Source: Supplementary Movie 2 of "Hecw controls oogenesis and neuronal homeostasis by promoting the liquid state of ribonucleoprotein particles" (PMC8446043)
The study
The authors remove or inactivate Hecw, a Drosophila ubiquitin ligase present in ovaries and neurons, and study ribonucleoprotein (RNP) granules, the membrane-less particles that carry and control mRNAs.

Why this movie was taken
It is the knockout half of a pair; Supplementary Movie 1 is the wild-type control. It shows an egg chamber in an ovary dissected from a 3-day-old HecwKO;Me31B::GFP female, mounted in halocarbon oil and filmed live on a spinning-disk confocal (40x oil objective). Me31B::GFP is a marker of RNP granules that also has a cytoplasmic fraction; its signal is displayed here in red. Single panel, single channel, no printed labels, clock or scale bar. The methods state one frame every 10 s for at most 30 min; the file has 360 frames, so the real time per movie frame is unsure.

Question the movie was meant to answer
How do Me31B-marked granules look and behave over time in an egg chamber without Hecw (size, shape, number, position, movement, contacts between granules)?

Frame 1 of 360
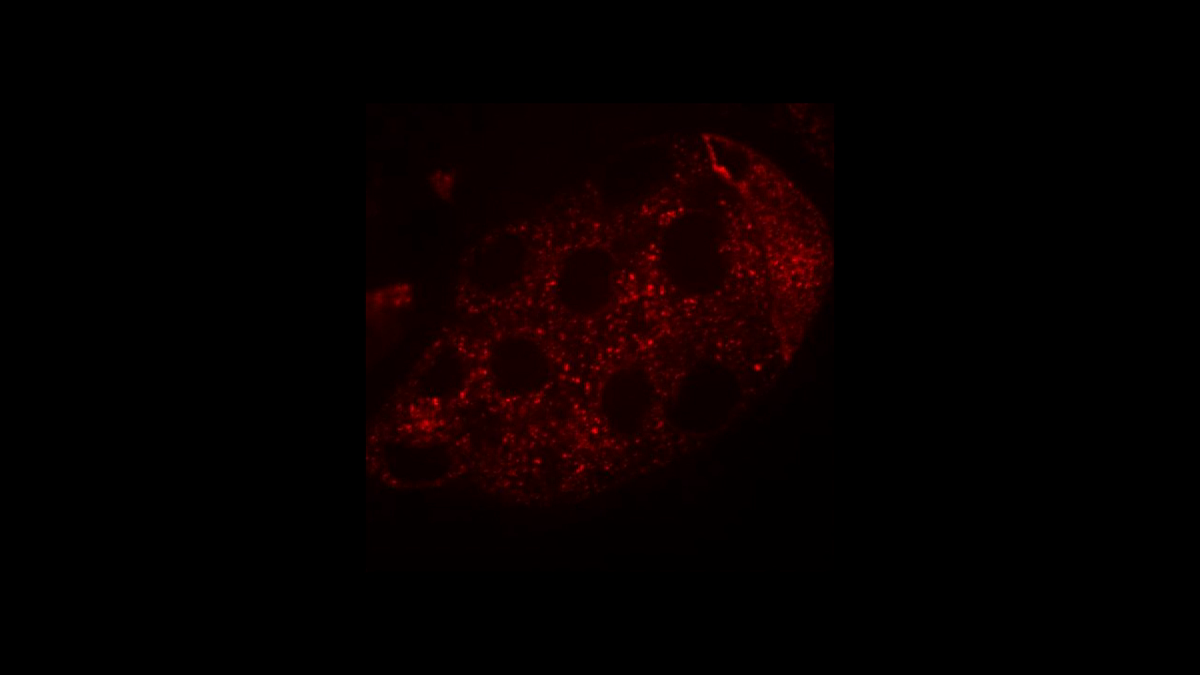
This egg chamber is a germline syncytium: nurse cells make mRNAs and proteins and pass them through ring canals into the oocyte, which is itself largely silent in transcription. Much of that mRNA travels repressed in RNP granules containing Me31B, the fly DDX6-family RNA helicase. Such granules are generally dynamic condensates, exchanging molecules with the cytoplasm while motors and cytoplasmic flow move them. The movie asks whether they keep that character without the ubiquitin ligase Hecw.

At the start, the nurse cells hold abundant discrete Me31B granules in the cytoplasm around their large nuclei, which exclude the marker. The granules vary in size, and between neighbouring nuclei some sit in clumps or elongated bodies, which could be touching granules, single irregular ones or chance overlap in the optical section. The oocyte, a crescent at the posterior end, has finer, denser puncta over a stronger diffuse signal, consistent with delivery from the nurse cells. Me31B also lines its anterior margin beside a dark pocket at one corner, probably the oocyte nucleus; with the small oocyte, this suggests mid-oogenesis, around stage 8. The cells look intact. One frame cannot reveal movement or fusion, and attributing any feature to Hecw loss needs the wild-type movie.

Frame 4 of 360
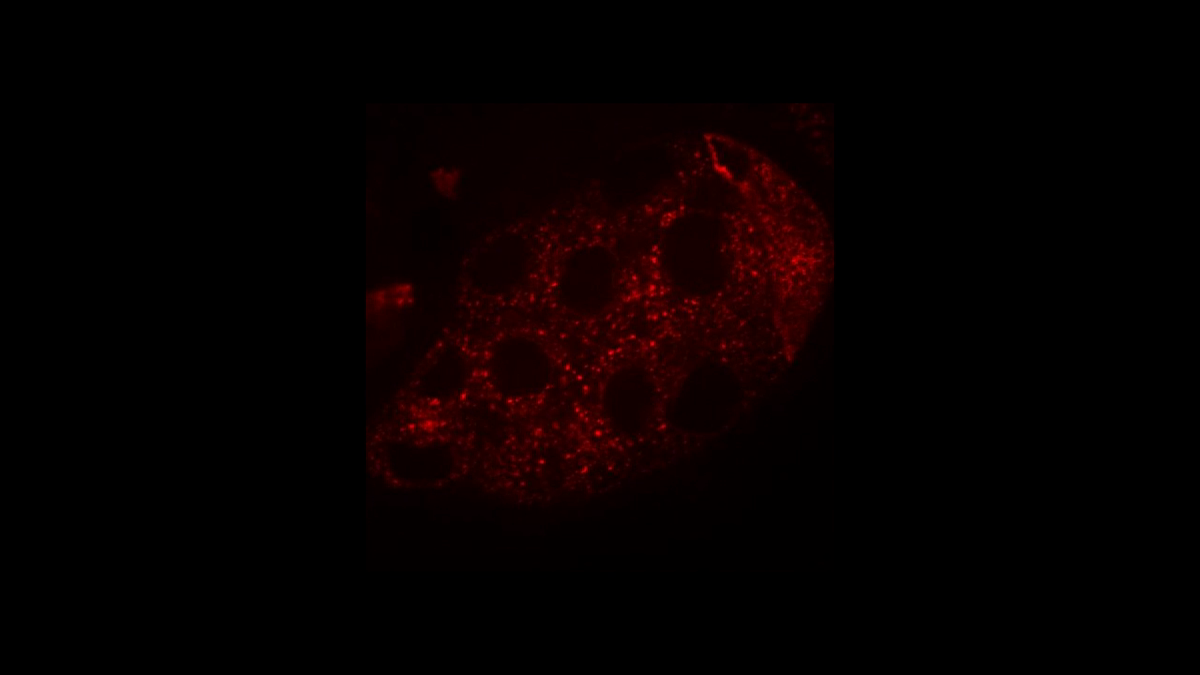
Over these first few frames the nurse-cell granules mostly jostle in place rather than stream. Many of the larger Me31B bodies between the big nuclei can be followed from frame to frame with their neighbours, while the smaller puncta around them rearrange more. Larger particles probably diffuse less readily through crowded cytoplasm, and some may be tethered, though slight drift of the whole chamber accounts for part of the apparent motion.

The clump against the large nurse-cell nucleus nearest the oocyte stays together but changes outline, from a loose string of granules to a more compact, looped body. Its persistence makes a chance overlap less likely, but the change could be rearrangement, early coalescence or a shift in focus; fusion is not resolved. One bright granule near the oocyte's edge is gone by the next frame, most simply by leaving the optical section. The oocyte's pool and its bright anterior margin persist, with no visible net delivery yet.

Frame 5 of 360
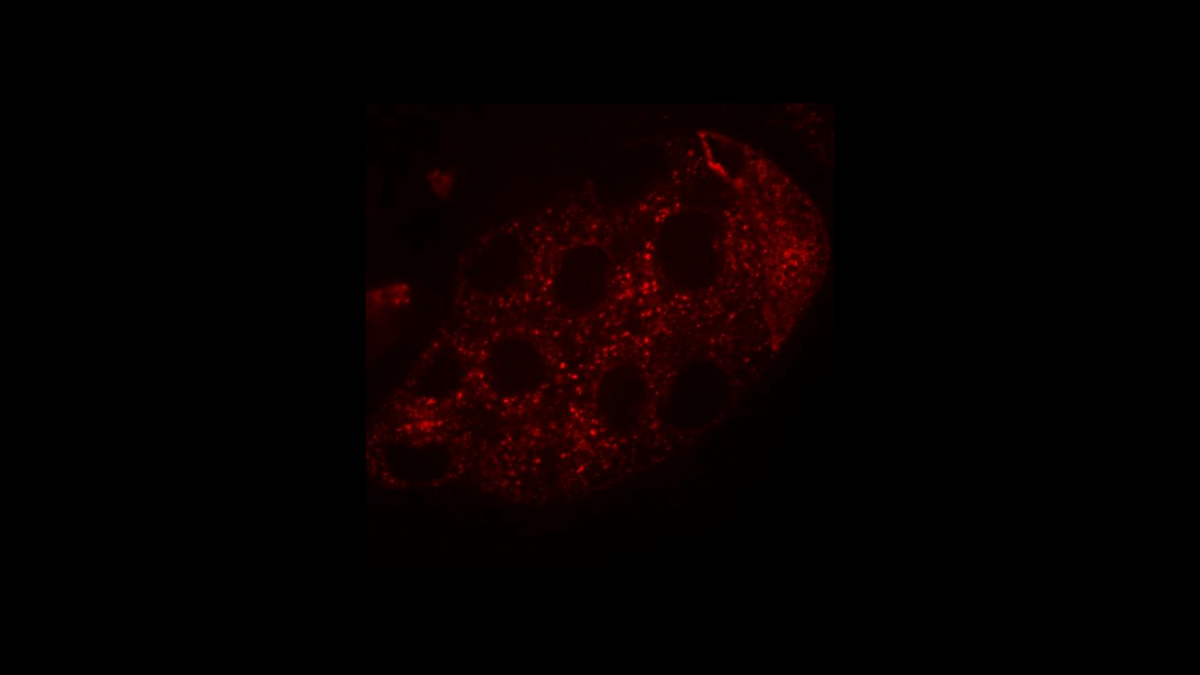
The nurse-cell granules keep jostling within their neighbourhoods, and the clump against the nucleus nearest the oocyte opens up again into several adjoining puncta. That weakens my earlier suggestion of early coalescence: liquid-like droplets that had truly merged would not be expected to separate so readily, so loose contact, or a changing optical slice through a cluster, fits better. The short row along the same nucleus keeps its order, so these larger Me31B bodies are probably confined by crowded cytoplasm or tethered, while smaller puncta nearby rearrange too much to follow individually.

The whole chamber shifts, and the oocyte's corner opposite the presumed nucleus shifts further, altering its outline. That is passive movement, tilt or deformation, perhaps from muscle-sheath contraction, rather than granule transport. Within the oocyte, Me31B looks more like a mesh around small dark gaps, possibly excluded by organelles or yolk, though the altered plane may simply expose it. No directed delivery from nurse cells is visible.

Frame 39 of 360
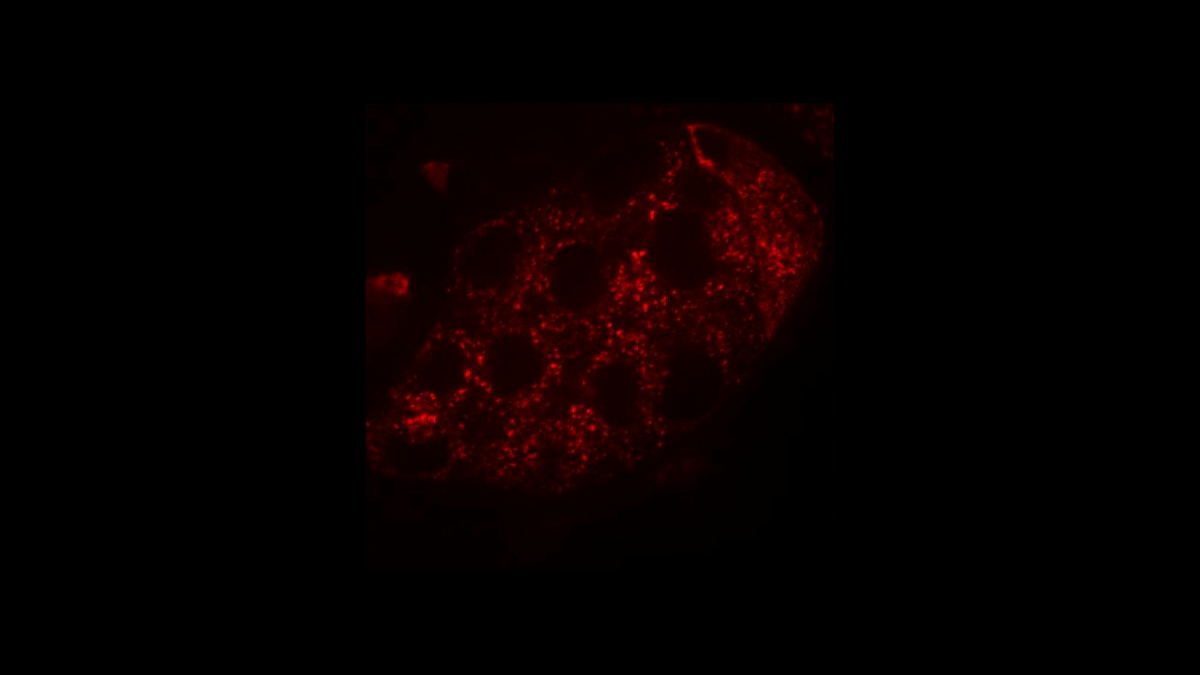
The nurse-cell granules are gathering into denser patches, most clearly between the nucleus nearest the oocyte and its anterior neighbour, while nearby cytoplasm becomes sparser. Individual Me31B puncta remain distinguishable in these patches, so this looks like crowding or contact rather than wholesale fusion. Slow flow, motor-driven transport or cytoskeletal confinement could collect them. The row beside that nucleus loses its earlier order, so the confinement I proposed held only briefly.

One large granule near the posterior nurse cell opposite the presumed oocyte nucleus persists through several views, then vanishes; dispersal is possible, but leaving the focal plane is simpler.

A dark boundary now separates the oocyte from a granule-rich patch in the adjoining nurse cell, showing that some puncta that earlier seemed continuous with the oocyte belong to that nurse cell. The oocyte's puncta also look coarser, perhaps through clustering or condensation from the cytoplasmic Me31B fraction. Focal drift could contribute, and stress after mounting could too, so Hecw loss is not yet implicated.

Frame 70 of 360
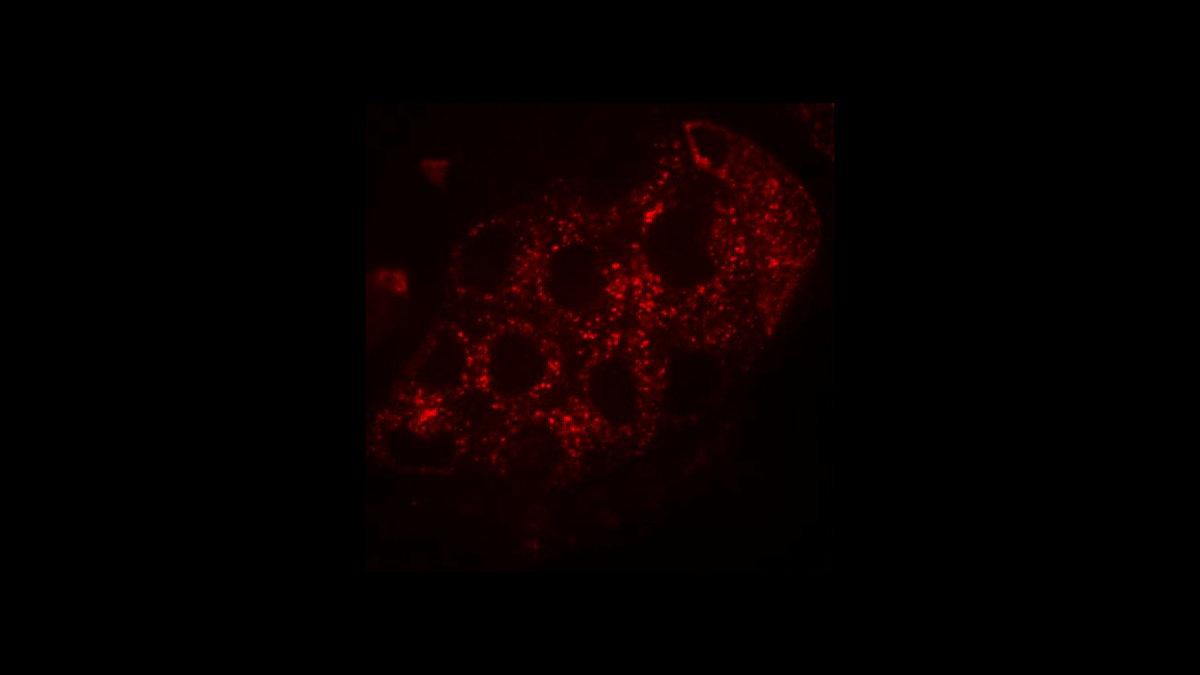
The Me31B granules along the nucleus nearest the oocyte draw together. On the side facing the presumed oocyte nucleus, a loose group becomes two or three abutting bodies, then one bright, elongated mass. Stickier contacts or confinement against the nucleus could produce this. The mass has not rounded up as a freely flowing droplet would, so I favour close packing or slow, incomplete coalescence; true fusion remains unresolved.

The dense patch on the anterior side of this nucleus instead opens into two groups separated by a dark gap, probably the border between two nurse cells. My earlier description of gathering there may therefore have combined two cells' granules.

The patch beside the oocyte thins without an obvious transfer of granules across the boundary. Nurse cells along one flank also lose signal as a dark, nucleus-like area appears, pointing to tilt or focal drift rather than granule dissolution. The oocyte's puncta reshuffle with no clear sustained coarsening.

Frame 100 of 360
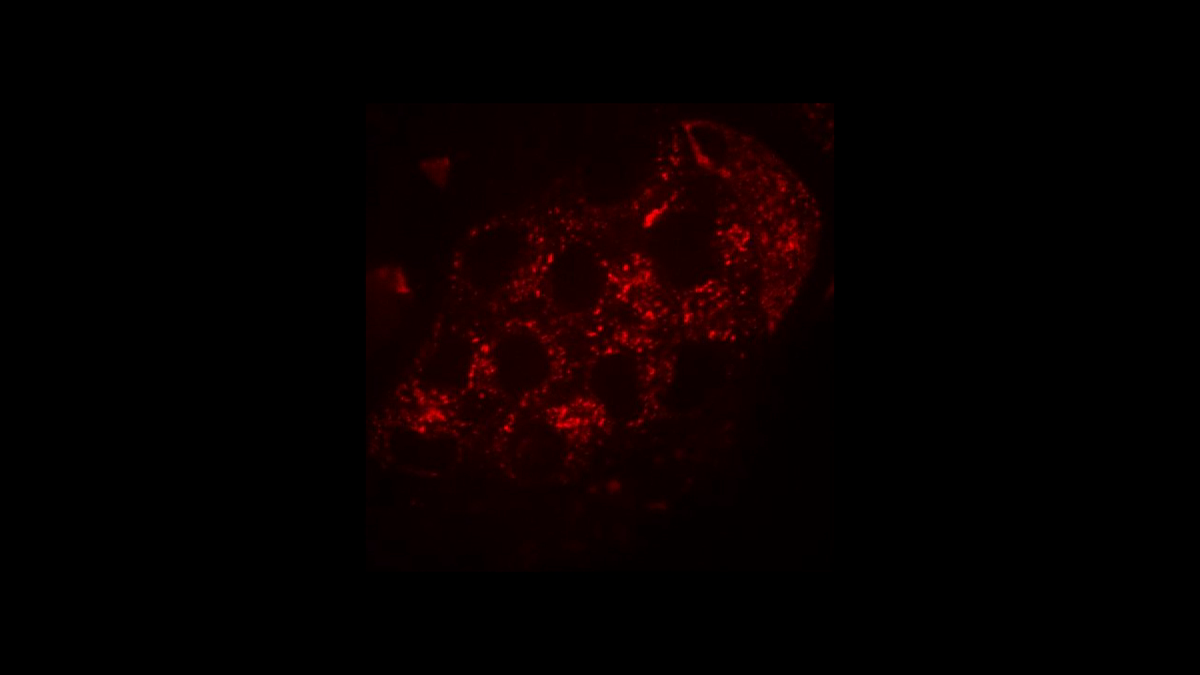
The nurse-cell granules crowd into patches and leave sparser cytoplasm between them. Between the nucleus nearest the oocyte and the oocyte itself, scattered Me31B puncta draw into a compact cluster, and a broad dark strip gradually opens along the oocyte boundary. Farther anterior, another group tightens into a dense band. Several cells change together and many puncta stay distinct, so I favour cytoplasmic flow or cytoskeletal confinement gathering sticky granules over wholesale fusion. Focal drift probably contributes, and stress from mounting remains possible.

The bright mass beside the posterior nucleus persists throughout, staying elongated and gaining a tapered tail. A freely flowing droplet would be expected to round up, so packed, slowly relaxing or externally held granules fit better; this alone does not show a gel-like state.

The patch anterior to that nucleus looks continuous again, so the gap I called a cell border is uncertain. The oocyte keeps its diffuse pool and puncta, with no visible transfer across the clearing.

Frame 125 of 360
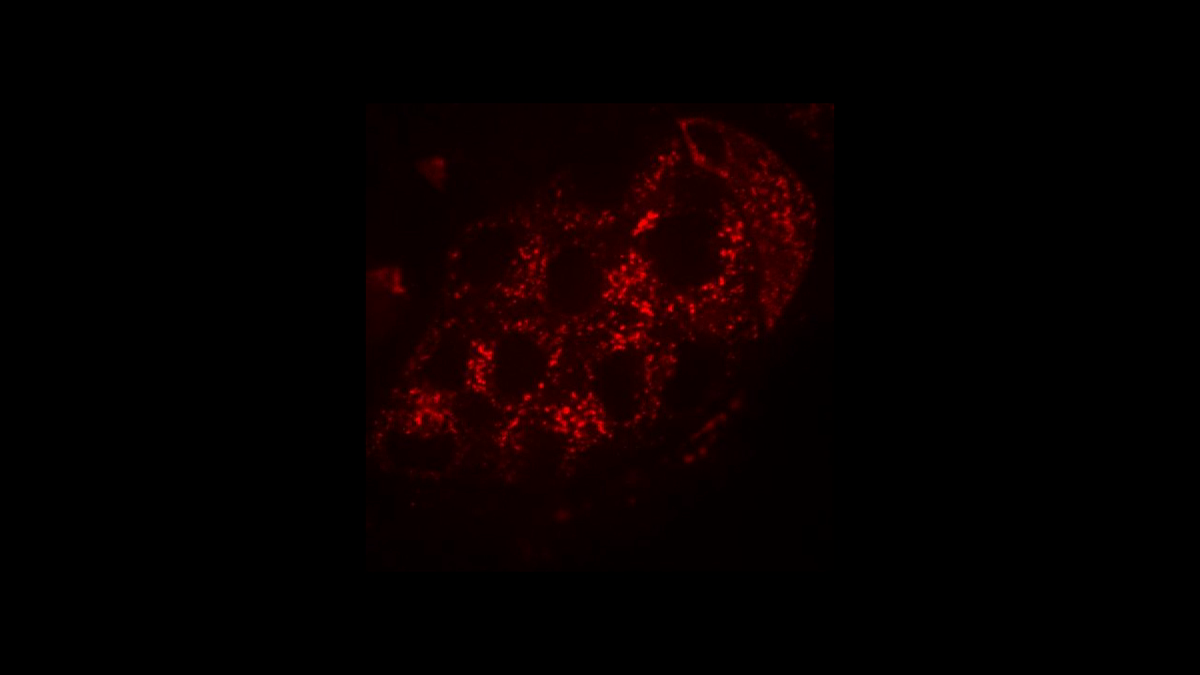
The nurse cells keep redistributing their Me31B granules, and the crowded patches prove loose. The dense band farther anterior opens into many separate puncta, while the compact cluster facing the oocyte spreads into a chain along the posterior nucleus that then largely persists. Elsewhere, a loose column between two anterior nuclei tightens. Such opposite changes fit local stirring by flow or motors among granules that touch reversibly, but they do not exclude slow growth: resolvable granules are now about a tenth fewer than at the start and the average body about a quarter larger.

The bright mass beside the posterior nucleus stays put but becomes lobed, with a small granule at its end away from the oocyte and the earlier tail lost. This supports a cohesive cluster over one relaxed droplet, though its material state remains unproven. The clearing along the oocyte boundary persists, probably marking the cell border.

Within the oocyte, coarse puncta become confined to the half beside the presumed nucleus, while the opposite corner becomes smoother and dimmer. Local flow or anchoring could segregate them, and tilt could contribute. No delivery is visible.

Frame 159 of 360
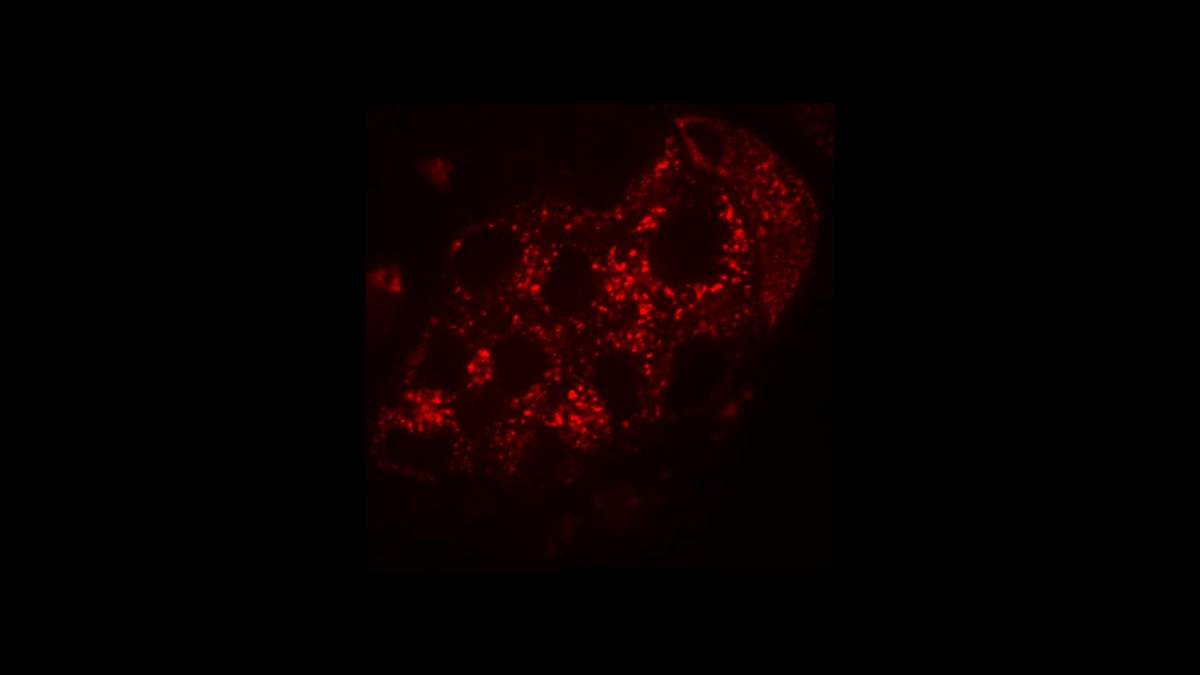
The nurse cells keep sorting their Me31B granules into loose, changeable clusters. The bright mass beside the posterior nucleus, cohesive for many frames, loosens into several distinct bodies, stretches along the nuclear edge, then separates into smaller groups. This is the strongest evidence here that it was an assembly of touching granules rather than one droplet, although some pieces may have left the optical section.

Elsewhere, the column between two anterior nuclei shortens into a compact oval cluster, while granules along the oocyte-side edge of the posterior nucleus stay strung out as beads and short rods. Cytoplasmic flow or motors probably press granules together and pull them apart, with weak adhesion holding them between times. Some granules in the lateral patch look larger and rounder, but similar bodies came and went there earlier, and no merger can be followed.

The oocyte keeps its diffuse pool while its puncta rearrange, with no visible delivery.

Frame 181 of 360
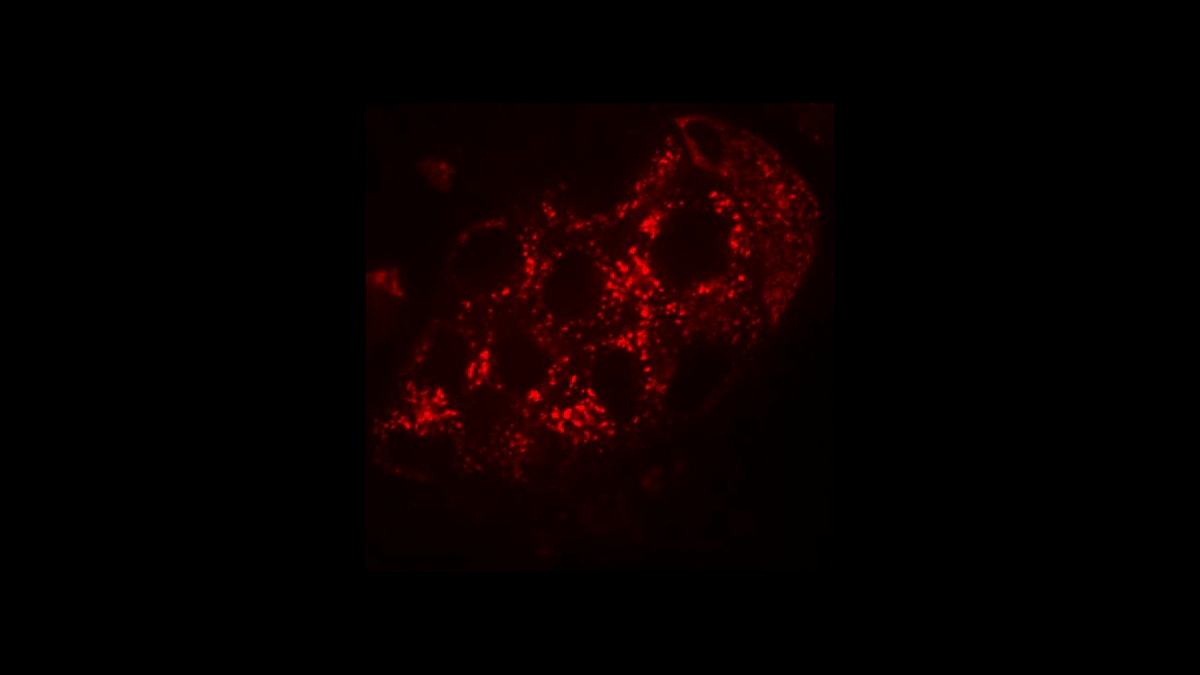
The nurse cells continue to assemble and loosen their Me31B clusters locally while the average body grows slightly: resolvable granules fall by about 6% and the remaining bodies enlarge. On the anterior flank of the posterior nucleus, two neighbouring bodies draw into one compact mass early in the interval, and it then persists with an uneven outline. Nearby on the same nuclear edge, granules gather into a short bar, thicken, and finally stretch into an oblique streak. Meanwhile the chain on that nucleus's oocyte-side edge first looks more continuous, then breaks into separate groups.

The lateral nurse cells show the same mixture: a loose group beside the large patch tightens into a bright clump, while the oval cluster farther anterior becomes a slanted column of distinguishable bodies. Elongation and breakup suggest forces from flow or motors acting on weakly adhering granules. The lasting compact masses could be slowly coalescing, but their internal boundaries are not resolved, and slight focal drift may contribute. The oocyte keeps its diffuse pool and changing puncta, coarse beside its presumed nucleus and fine in the opposite corner, with no visible transfer from nurse cells.

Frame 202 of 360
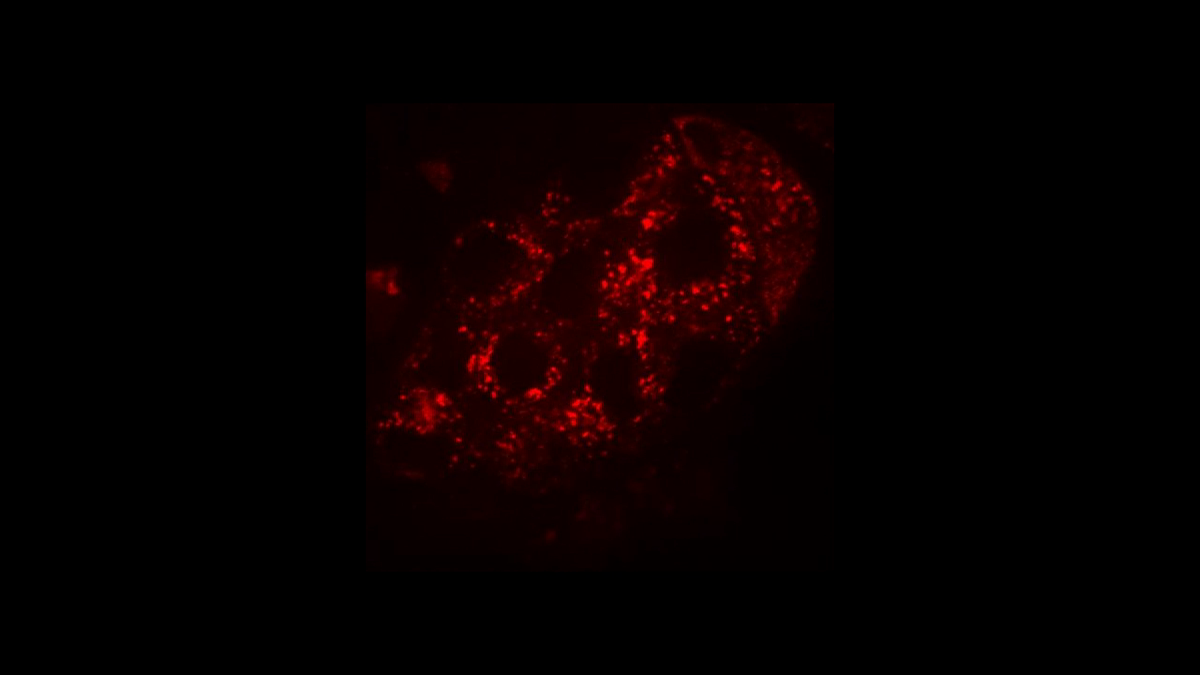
The nurse cells now hold many Me31B granules close around their nuclei. Beside one anterior nucleus, the slanted column first gains a tail of puncta along the nuclear edge, then extends the other way, forming a crescent; granules also line part of the opposite side, and a compact clump at the edge between them persists throughout. The neighbouring anterior nucleus gains a similar arc, while the cytoplasm around the nucleus between them and the posterior one thins.

Flow or motors may be gathering granules at nuclear surfaces, and Me31B is known from other work to associate with perinuclear nuage. However, several nuclear outlines change together, so a shifting focal plane probably exposes some of this pattern.

The large patch anterior to the posterior nucleus stays cohesive but lobed, with fewer small puncta around it; slow coalescence is possible, though no merger can be followed. The streak below that nucleus gives way to separate, rounder bodies, again favouring reversible contact. The oocyte shows no visible influx.

